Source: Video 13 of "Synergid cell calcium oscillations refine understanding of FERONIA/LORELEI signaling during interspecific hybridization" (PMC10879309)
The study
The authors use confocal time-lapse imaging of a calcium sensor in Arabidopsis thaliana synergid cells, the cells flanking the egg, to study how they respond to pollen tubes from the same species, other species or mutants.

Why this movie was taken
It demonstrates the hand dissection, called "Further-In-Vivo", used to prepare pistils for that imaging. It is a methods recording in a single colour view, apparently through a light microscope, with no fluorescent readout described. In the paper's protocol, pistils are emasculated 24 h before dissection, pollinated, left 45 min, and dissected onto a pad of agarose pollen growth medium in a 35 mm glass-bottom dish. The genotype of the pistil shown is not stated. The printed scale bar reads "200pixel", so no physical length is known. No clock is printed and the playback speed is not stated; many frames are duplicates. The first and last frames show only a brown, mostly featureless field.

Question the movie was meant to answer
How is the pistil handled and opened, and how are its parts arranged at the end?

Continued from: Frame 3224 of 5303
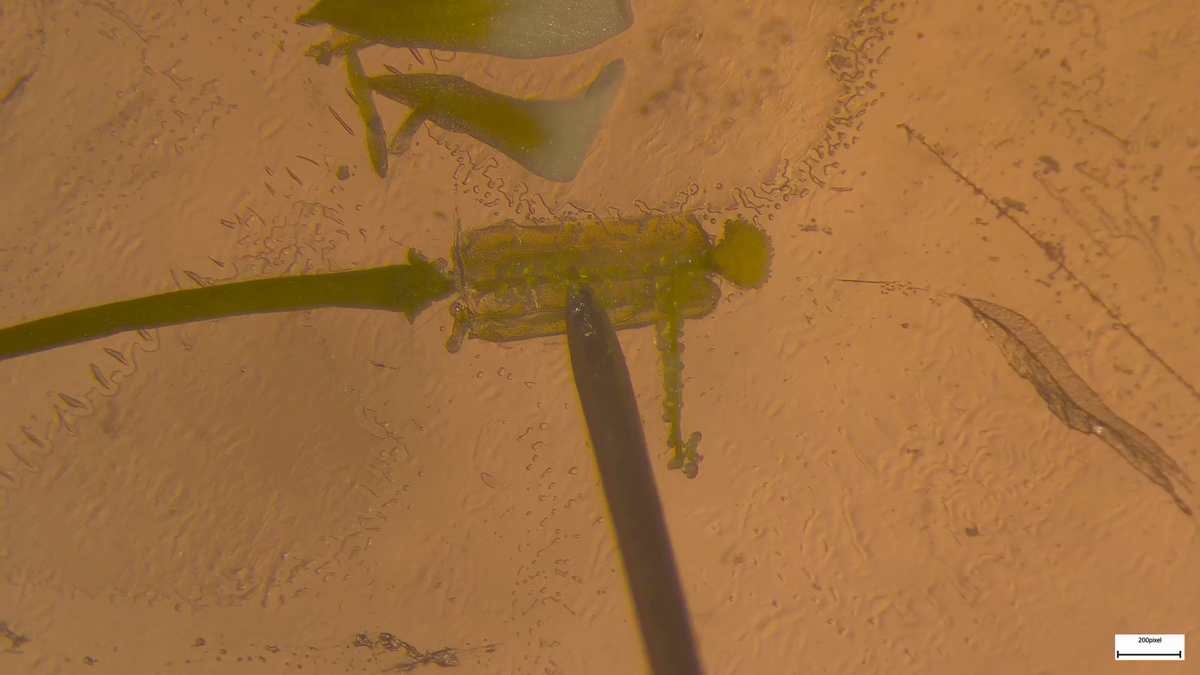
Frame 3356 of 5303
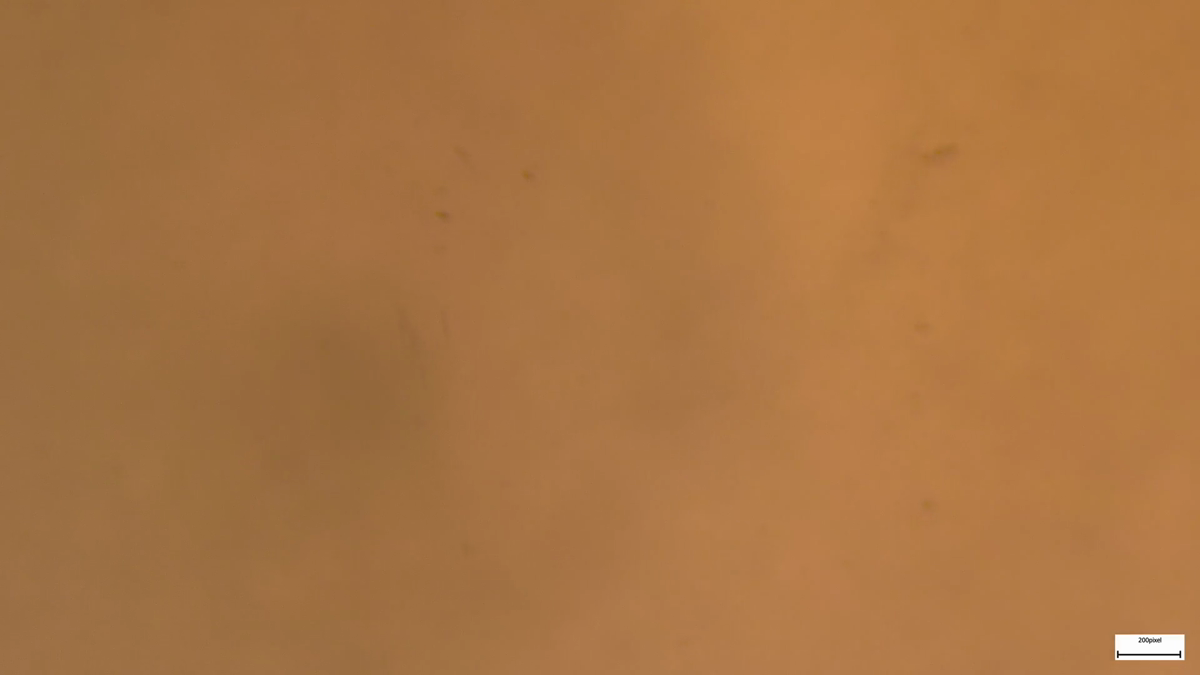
The peeled strand of ovules is still joined to the pistil just below the style, and that junction has now survived more handling. The tool's tip caught the strand near its free end and swung it toward the ovary base, then worked beneath it over the middle of the ovary and back up to the corner of the valve beside the style. The strand swung without detaching. Its beaded outline persists, so most ovules probably remain on their stalks. Moving it aside gave the tip access to the ovules left along the midline, but I see no second strand freed.

Bending here matters because any tube reaching these ovules must pass through that junction. Continuity of the strand does not show that the transmitting tract inside is undamaged.

Pistil and petals then swung round together, and all plant tissue left view, replaced by straight-edged surfaces and finally a blurred field. I see no transfer, so the pistil's arrangement after this handling is unknown.

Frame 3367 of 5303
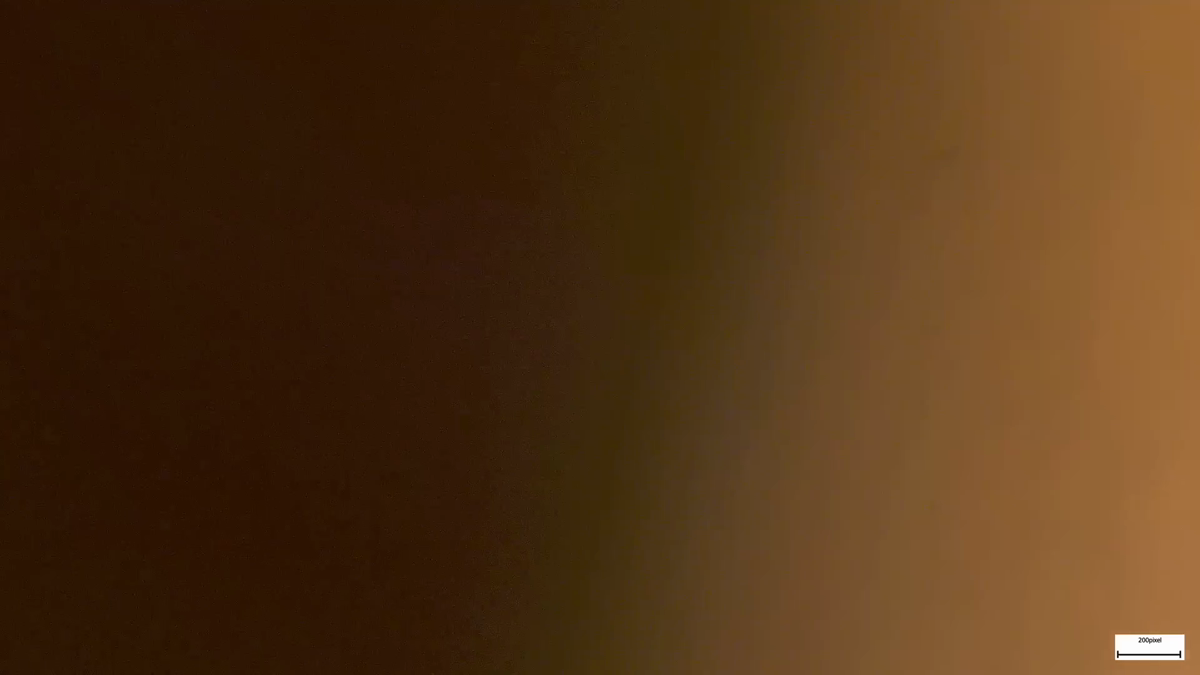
The pistil remains out of view, so these few frames tell us nothing new about its tissue. A broad, soft-edged shadow spreads over more than half of the empty field. It is far too large and blurred to be a plant organ at this focus, and is probably a hand, tool or dish passing close to the lens or blocking the light. That would fit preparation for a transfer, but I see no stigma, valve or ovule being carried.

The last clear arrangement therefore still stands: valves spread, with one strand of ovules joined just below the style. If the opened pistil is waiting off medium, its ovules are losing water without the closed ovary's humid chamber, and their synergids depend on that surrounding tissue staying hydrated. How long this lasts can't be judged, because the playback speed is unknown.

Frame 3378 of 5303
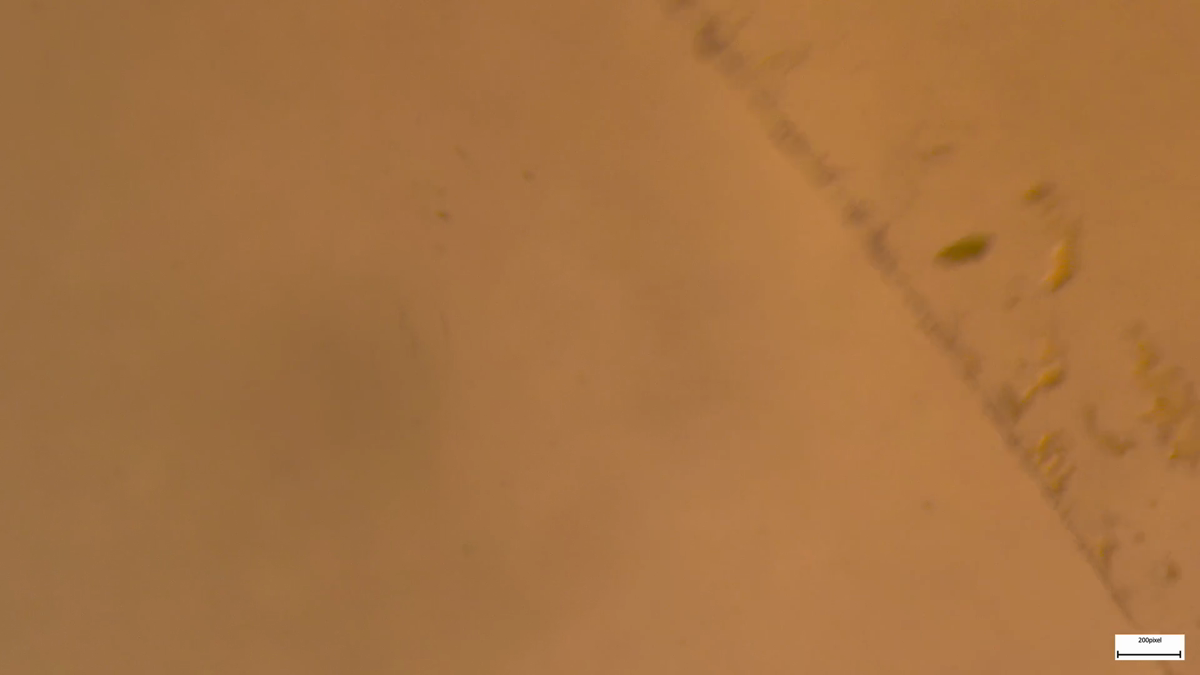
The opened pistil still cannot be identified, so its last clear arrangement stands, with the valves spread and one strand of ovules joined below the style. The shadow has cleared, which supports my reading that something briefly blocked the light, and the field now shows a straight boundary with small fragments lying on one side of it.

One fragment is compact, green and spindle-shaped. Its color suggests chlorophyll-bearing tissue, perhaps a piece of sepal or valve, but it has no stigma or row of ovules that would make it the dissected pistil. The paler fragments are probably floral debris, or marks in a soft or sticky surface.

The boundary could be the edge of the agarose pad or of a strip on which the flower was dissected. Which it is matters, because only the moist medium would slow water loss from exposed ovules and support tube growth. I see no tissue crossing it, so transfer is not shown.

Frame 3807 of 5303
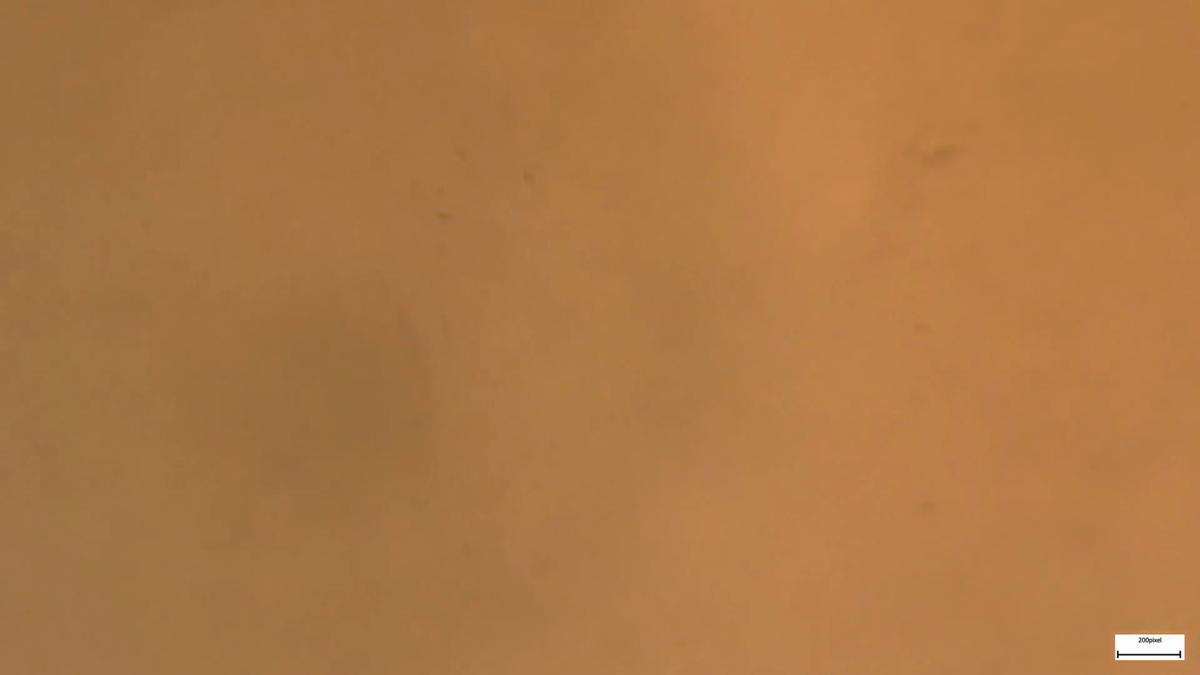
The stigma and style, with their ovules, have now been lifted out of the ovary wall. The opened pistil first came back into view beside the same detached petals, so it had not yet been transferred. One strand still crossed a valve, joined below the style, and more ovules lined the midline. The tool's tip ran along that midline from the style to the base and back, and narrow gaps opened between the row and the valves, so it was probably freeing this second row.

Forceps then closed across the style just below the stigma and raised it. The stigma moved off with the peeled strand trailing from it, and the midline row left the ovary at the same time. The two valves stayed stuck to the surface with an empty groove between them, and the receptacle and pedicel stayed behind. Valve removal and pickup are therefore one step: the valves are left, and the reproductive core is carried away. The row's clean exit suggests that its base and its attachment to the valves had already been cut.

The style is a convenient handle but also the tubes' only way in, so squeezing it could harm tubes already inside. A patch of fine grains remains where the stigma lay; it could be pollen or an imprint left in a sticky surface.

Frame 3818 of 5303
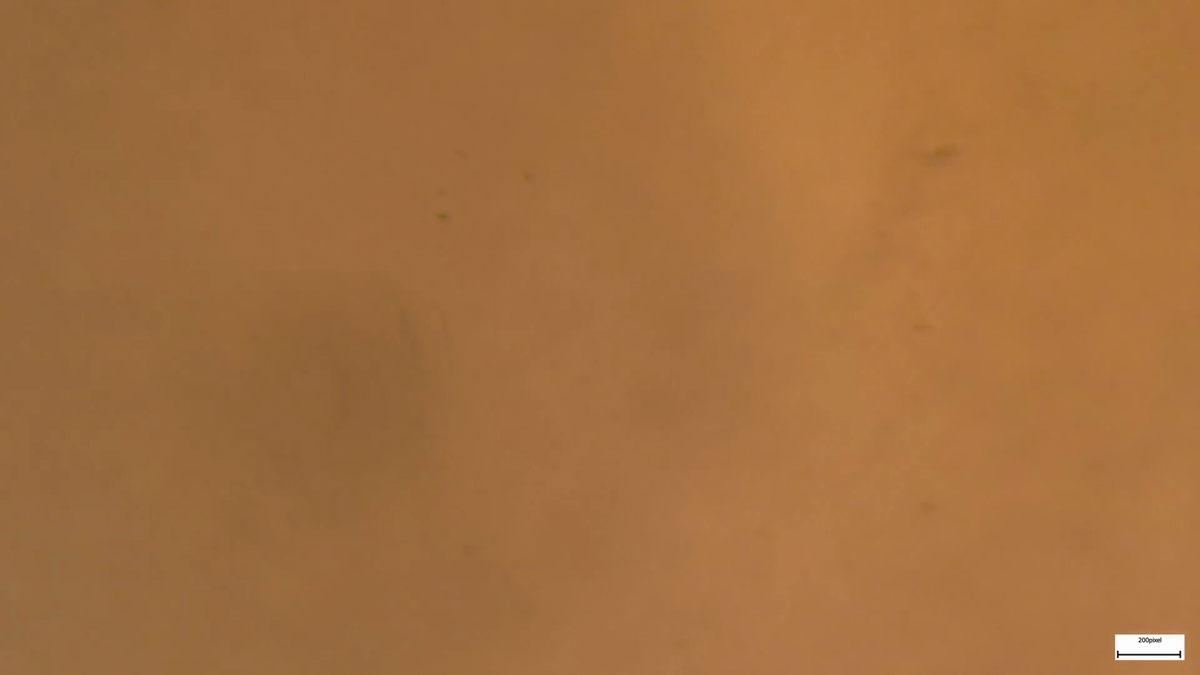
The lifted stigma and its ovule strands stay out of view, so this short interval shows no change in them. The field holds only a few specks, which keep their positions while the light dims slightly, and none has the beaded arrangement of attached ovules, so I wouldn't read them as ovules dropped in transfer. They are also too indistinct to call pollen.

The tissue is probably still in the forceps, hanging from the style. Without valves or receptacle, its most vulnerable link is the junction where both strands meet below the style, which must now bear the ovules' weight and any pull from surface water. The ovules are also exposed to air on all sides, so a short carry would limit drying. Whether junction and ovules survive can be judged only when the tissue reappears.

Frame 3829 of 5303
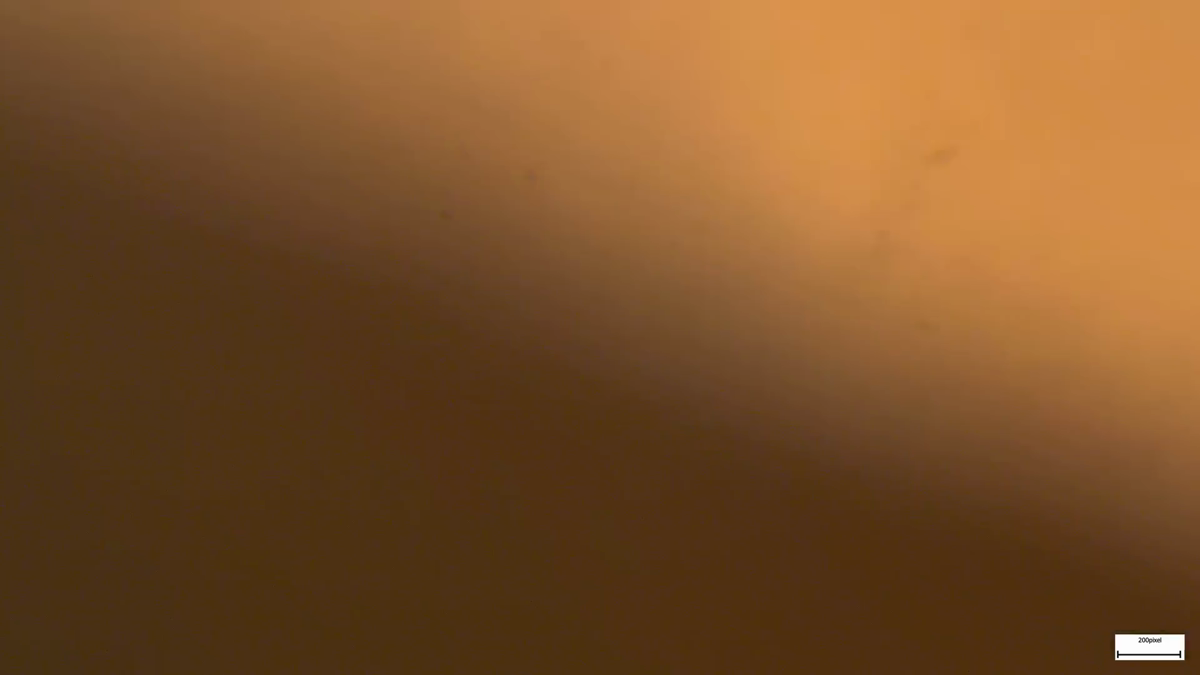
The lifted pistil core is still out of view, so I can report no change in its tissue. A broad, soft-edged shadow now darkens more than half the field. It is too large to be the tissue at this focus, and is probably a hand, tool or dish blocking the light, which fits a transfer in progress. The faint specks stay in place as it spreads, so they aren't tissue being carried with it.

The last clear state was a stigma and style in forceps, with one strand trailing and the second row of ovules gone from the emptied valves. If a strand's junction breaks during the carry, its ovules need not be lost to the tubes: in semi-in-vivo assays, Arabidopsis tubes leave a cut style and cross agarose medium to reach excised ovules (PMC1489931). Moist contact between style, ovules and medium would then matter more than an unbroken strand, but I have not yet seen the tissue reach medium.

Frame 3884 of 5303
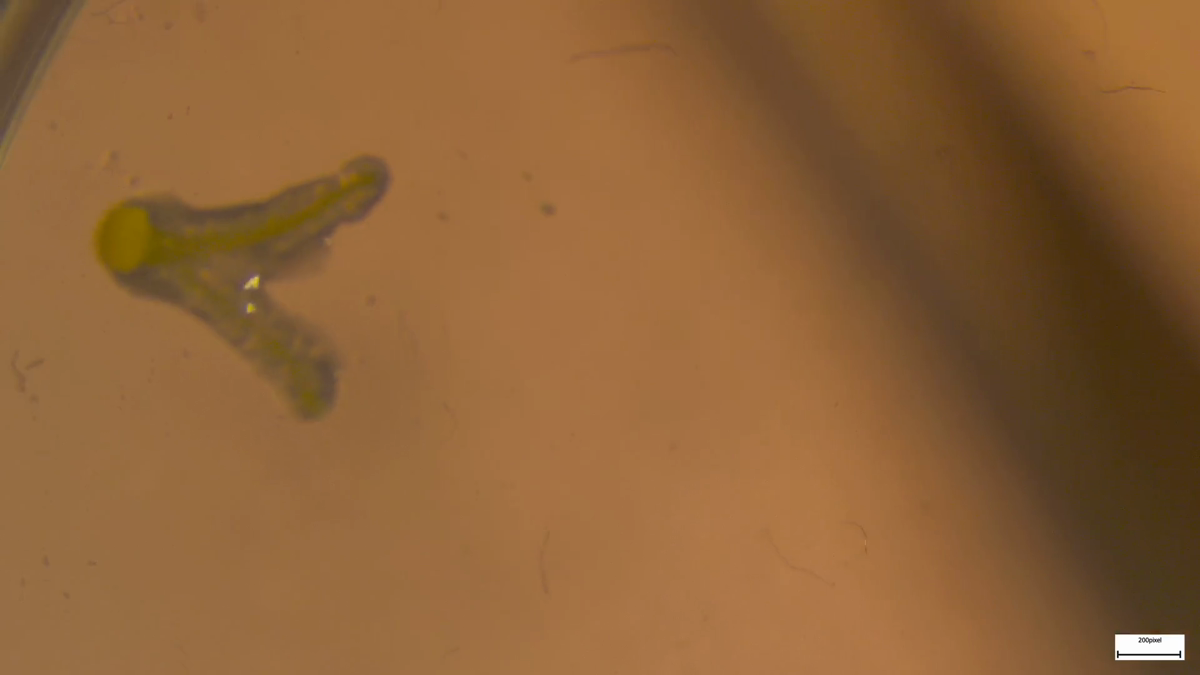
The pistil now in view on a different, cleaner surface is probably not the one just lifted, but another prepared the same way earlier. It already lies flat, with no forceps holding it, and its two arms are broad and bordered by a translucent, uneven fringe, whereas the strand carried off was thin and beaded. An emptied pair of valves on a second pedicel lay near the flower at the start of the dissection, which would be this pistil's remains.

It therefore shows what the preparation aims for: a rounded stigma on a short style, and two diverging arms whose dense axis with fringe fits placental tissue bearing ovules. The septum was probably split lengthwise, so that tubes could follow transmitting tissue into either arm, if each kept a share of it.

The stigma, arms and a nearby speck rotate together while the fork's angle holds, so the dish was turned and the tissue probably adheres to it. Glints in the fork suggest a wet film. The curved rim fits the dish's well or an agarose pad, making this probably the imaging medium. Two blurred bars, probably the forceps' tips, now come in, perhaps with the new pistil.

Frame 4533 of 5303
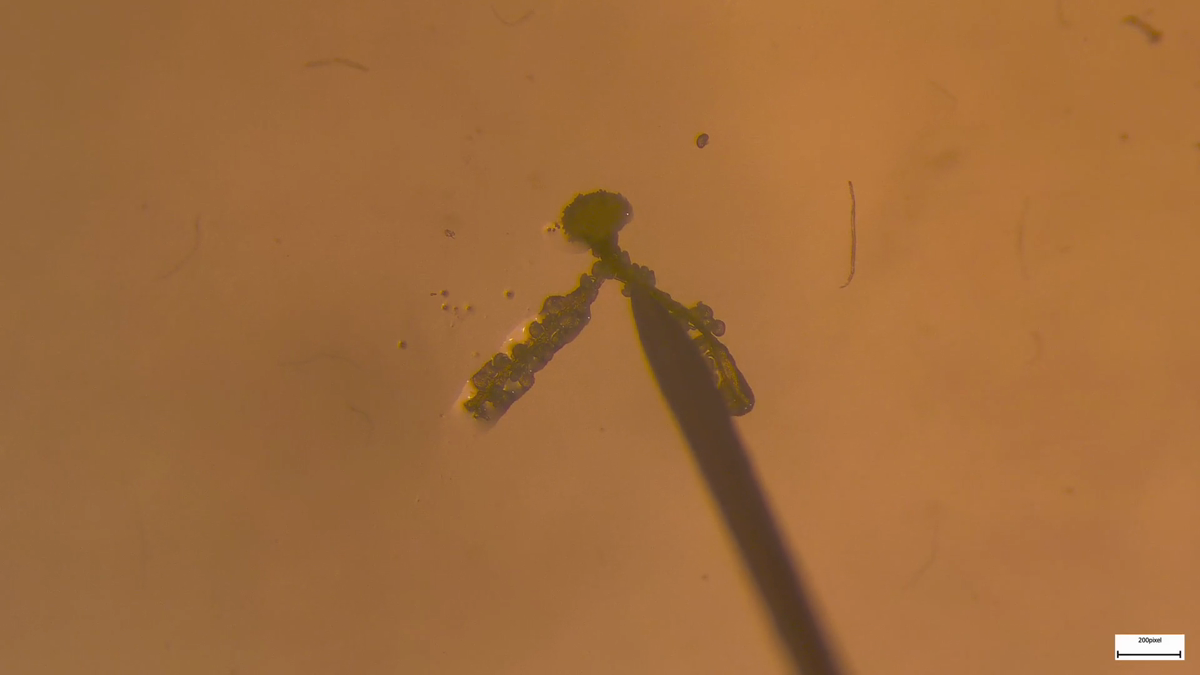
The newly dissected pistil has arrived on the medium and its two arms are being settled on the surface. Forceps holding it at the style lowered it beside the flattened pistil, with both in view together, then opened and released it. That confirms two separate pistils, and shows that the new one kept both strands: the peeled one and the row freed from the midline, joined below the style. Each carries rows of rounded ovules, so the septum and its placental tissue were split lengthwise.

At first the arms are thin beaded strands, their ovules standing out singly. As the tip passes along first one arm and then the other, the first becomes about half again as wide, with translucent material among its ovules and a bright rim, while the second curls into a loop at its end. The strands are probably being pressed or rolled flat, drawing up a film of water. Ovule growth cannot explain so quick a change. Both arms pivot as they are pushed but stay attached.

After the pistil leaves and re-enters view it lies beside the same debris, so it was not moved elsewhere. Small round bodies lay near its stigma before the tip touched it, much smaller than ovules and of plausible size for pollen: a tentative hint of pollination. No tubes can be resolved.

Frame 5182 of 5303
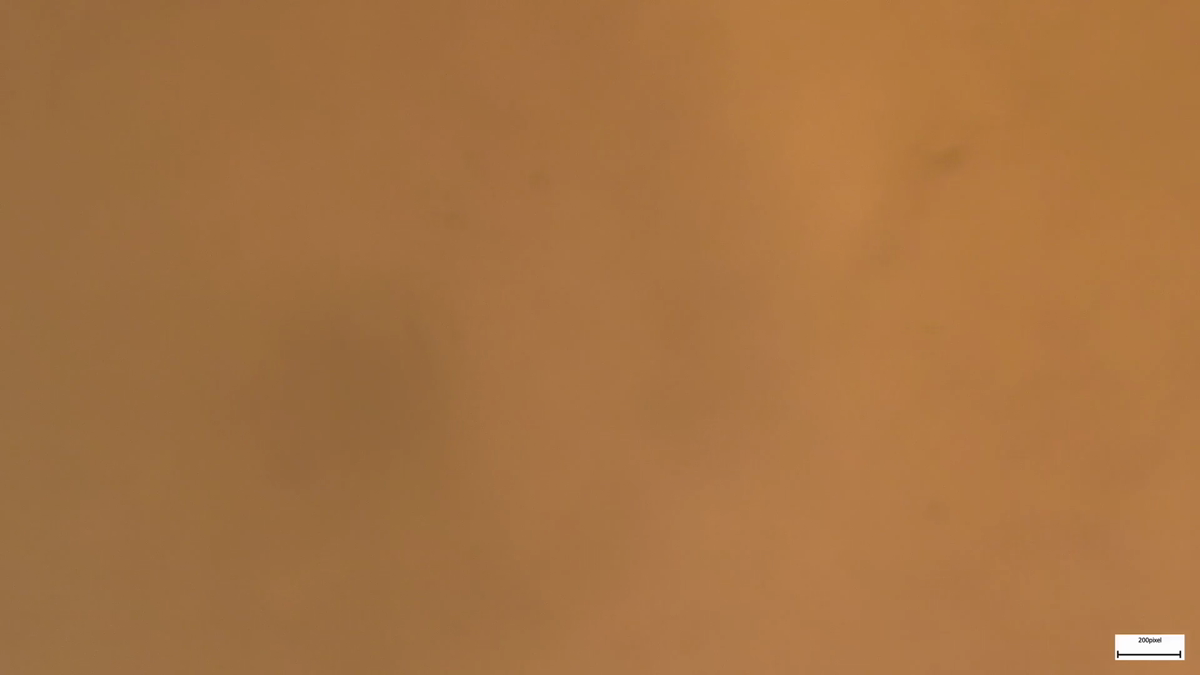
The second ovule-bearing arm is being unfolded and laid flat, which brings the new pistil to the form of the one beside it. The arm began thin near the style and looped at its free end. As the tip moved up toward the junction and then back to the end, the loop opened and the arm broadened, showing a darker axis with translucent, beaded tissue beside it. That axis is probably placenta and septum, with ovules on either side. A halo at its end supports a liquid film, which would probably hold the arm down and keep the ovules hydrated. By the end the fork, film included, is about twice as wide as at the start of this handling.

The tip then passed along both sides of the fork and up to the stigma's base. The junction looks wider but unbroken, so a route for tubes remains plausible, though the transmitting tract cannot be seen. The small round bodies stay beside the other arm, with no visible tubes.

The earlier pistil then came back into view next to the new one, with equally broad, film-bordered arms, and the tip briefly reached it. The last clear arrangement is therefore two pistils near the edge of the same well or pad, each a stigma above two ovule-bearing arms. Both have now left view.

